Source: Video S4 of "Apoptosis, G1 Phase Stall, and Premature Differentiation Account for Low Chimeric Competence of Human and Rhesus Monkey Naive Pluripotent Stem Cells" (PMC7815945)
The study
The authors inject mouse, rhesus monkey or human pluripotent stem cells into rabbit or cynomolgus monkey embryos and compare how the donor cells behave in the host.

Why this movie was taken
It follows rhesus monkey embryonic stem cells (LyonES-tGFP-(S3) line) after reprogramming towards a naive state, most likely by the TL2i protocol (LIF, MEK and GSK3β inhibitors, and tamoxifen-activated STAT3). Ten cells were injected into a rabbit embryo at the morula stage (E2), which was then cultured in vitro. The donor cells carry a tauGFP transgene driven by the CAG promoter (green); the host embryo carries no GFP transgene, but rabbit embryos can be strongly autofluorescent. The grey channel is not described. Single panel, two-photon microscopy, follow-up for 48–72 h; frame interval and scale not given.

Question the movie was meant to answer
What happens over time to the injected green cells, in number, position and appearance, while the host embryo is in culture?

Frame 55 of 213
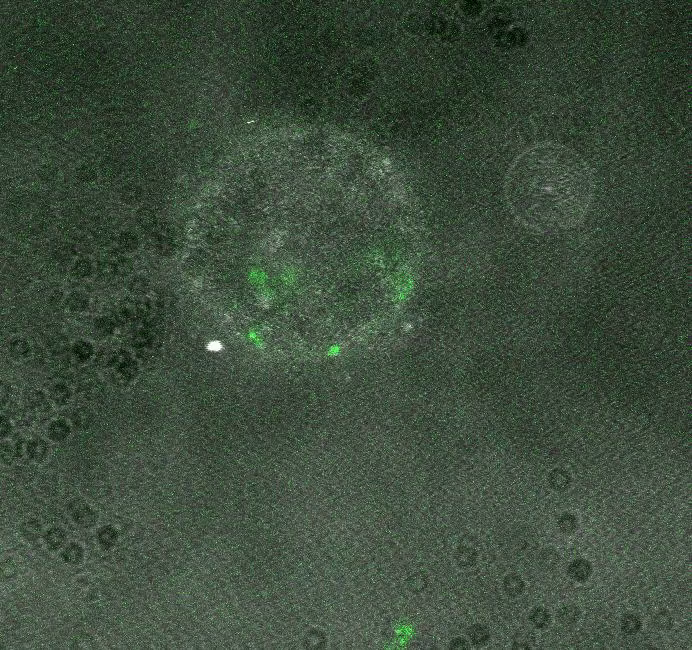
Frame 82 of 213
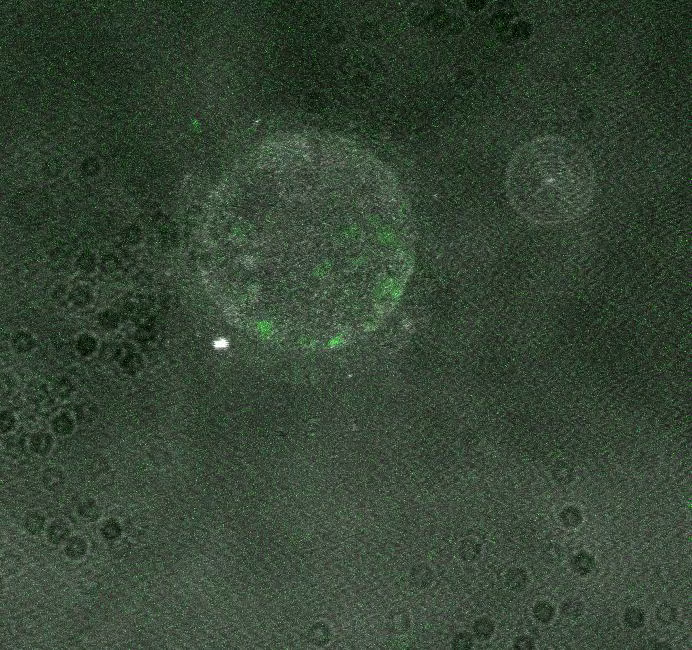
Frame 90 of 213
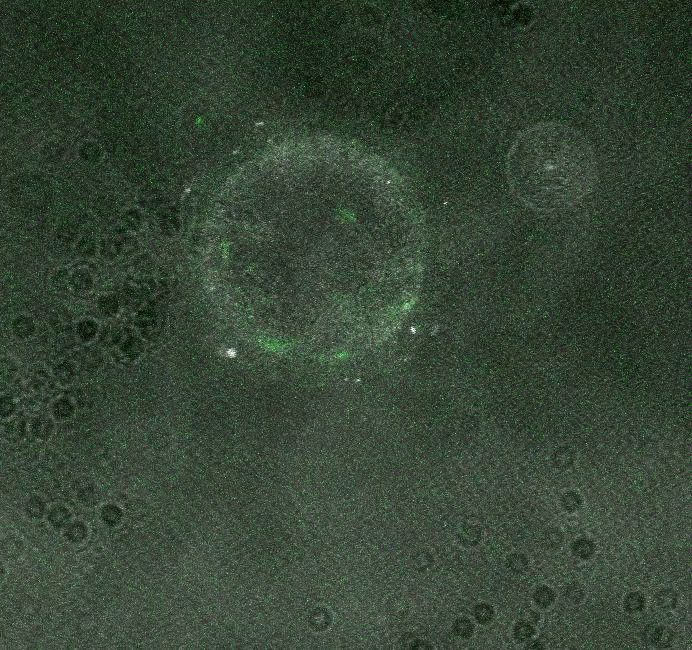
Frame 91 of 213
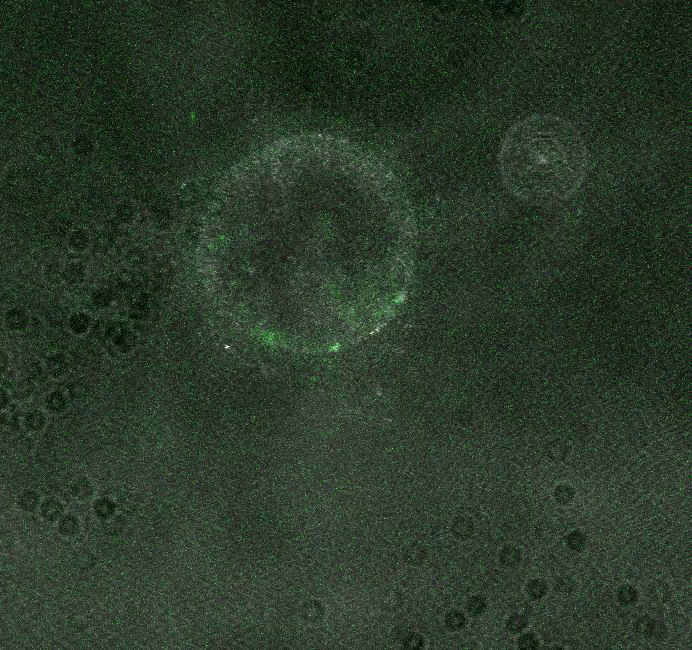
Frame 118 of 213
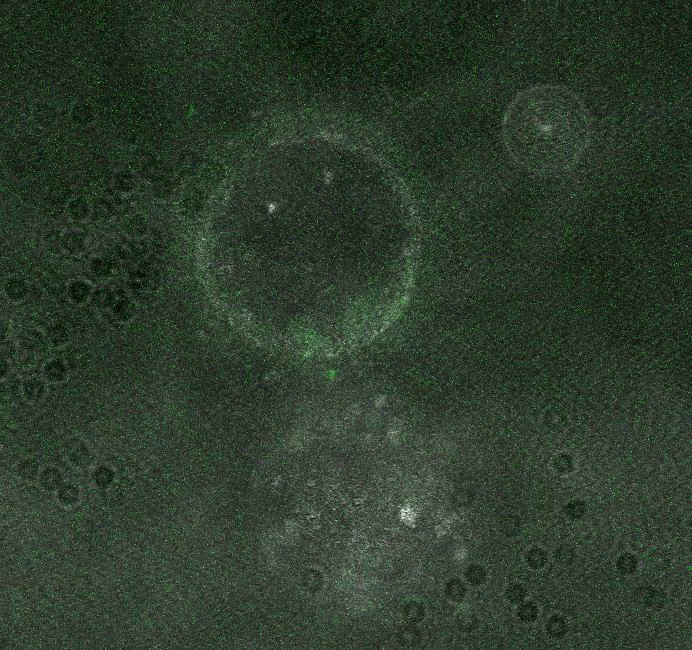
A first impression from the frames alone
The largest donor patch breaks into small separate bodies while nearby structures stay in focus. Seen: at frame 79 the donor cells still form one broad tauGFP patch. By 82 only small dim pieces remain there, and by 85 several separate small bright bodies are scattered through the interior. Between 79 and 85 the two marginal tauGFP pieces, the embryo rim and the bright debris outside all stay visible with similar sharpness, so a plane shift alone explains the loss less well here than at frames 76-77 or 90-91. Inference: this may be the main donor loss event, either apoptotic fragmentation or dissociation into single cells just before the clear cavity appears. The notes leaned more on focus. Established: primate pluripotent cells that lose adhesion readily undergo apoptosis or blebbing.

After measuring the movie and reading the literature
Monkey cell cluster fades inside rabbit embryo
In one movie a cluster of green monkey stem cells inside a rabbit embryo shrinks to a few small dots within a few frames and does not visibly return, but the movie cannot tell cell loss from cells moving out of the imaged layer.

The needed tests, a z-stack and a death marker, cannot be run on this movie, so cell death and even net cell loss remain unproved. What is seen is one event in one embryo, most likely carrying rhesus TL2i cells.

The donor cells form a broad green patch on one wall. Between frames 79 and 82 its thresholded area falls from 1634 to 385 px, reaches 71 px at 90 and does not recover by 135. Image brightness does not step at 77-90, debris and marginal pieces are steady to about 85, and the background hardly moves at 80-81. Bleaching and display scaling do not explain it.

The description needs narrowing. Scattering is slight: five weak interior bodies at 82, two or three at 83-87, one at 90. Thresholding also exaggerates the loss. Total green in the embryo falls only 24% by frame 82, and 60% by 90.

The first reader's focus argument fails. At frame 62 the same patch falls from 1564 to 267 px, total green falls 27%, and both return at 63, while the marginal pieces remain. So the fall at 82 is no larger than a fall known to be reversible. Frame 62 does have a 12 px background jump that 80-81 lacks. But a second body, on the left, appears at 80-81 and is gone at 82 without such a jump, a bright spot seen at 56 and 62 returns at 83-90, and a green object low in the field vanishes at 77, which suggests a change of imaged depth.

Of four other movies, one (mmc5) shows a similar change as its embryo hatches, with partial re-merging on the way. In mmc4 a single clump dims and later brightens, showing how loss can be only apparent. Mouse cells grow as one main mass, and mmc7 is not testable. That is two of three movies with a clear primate cluster.

I put partial real loss at 47% and mainly depth at 43%, effectively undecided. Apoptosis is plausible only from the paper's general statement and from BCL2 rescue of human cells. Timing to the cavity is weak, since frame 91 coincides with a brightness step.

The paper reports donor loss in general. Live apoptosis of injected stem cells is known in mouse, and death of human cells in mouse and rabbit embryos is known. At most this is another case of a known kind.

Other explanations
1. Mainly depth: the cluster slides or rotates out of the imaged layer as the blastocyst expands, about 43%. For: the reversible loss at 62, the 44-56 decline with recovery from 59, the lower-right spot at 83-90, the left body's coming and going, dimming and return in mmc4. Against: no jump or radius change at 80-81, and no recovery to 135. A dim crescent at lower right from about frame 110 may be donor cells or host autofluorescence; not resolved.
2. Dissociation of living cells without loss, about 8%. For: one upper-right body persists over about 83-90, and signal below threshold falls less than area. Against: bodies do not become more numerous.
3. Bleaching, display change or noise, about 2%. Against: no brightness step at 79-82 and steady marginal pieces to about 85.

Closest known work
PMC7815945 (opened): the same movie and general donor loss; no description of this event. Nearest independent paper: PMC4725202 (opened): live z-stack imaging of mouse ES cells in mouse embryos, apoptosis by nuclear fragmentation with cleaved caspase 3, more of it on day two for 2i/LIF cells; differs in species, nuclear label and full stacks. PMC6220315 (opened): about 80% of human iPS cells annexin V positive in mouse embryos after injection and one day of culture; annexin V also in rabbit embryos; fixed time point. PMC5752840 (opened): GFP-positive control human ES cells scarcely seen in mouse blastocysts, rescued by BCL2L1. What is left as new: only the possible rapid loss of a whole rhesus cluster, seen in one embryo and not separated from a depth change.

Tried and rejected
Noise statistics and background-bubble contrast as a focus measure: flat within 77-90, but also flat at frame 62 where the patch plainly vanished, so they cannot exclude a depth change. Embryo radius as the cause: correlation with patch area about -0.5 in both windows; lower-right spot with patch area -0.45 (50-76) and -0.78 (77-90); suggestive of depth or expansion, not decisive; automated radius is unreliable before frame 50. Thresholded signal as evidence of disappearance: weakened, because unthresholded signal falls far less. Checks failed with code errors and were rerun.

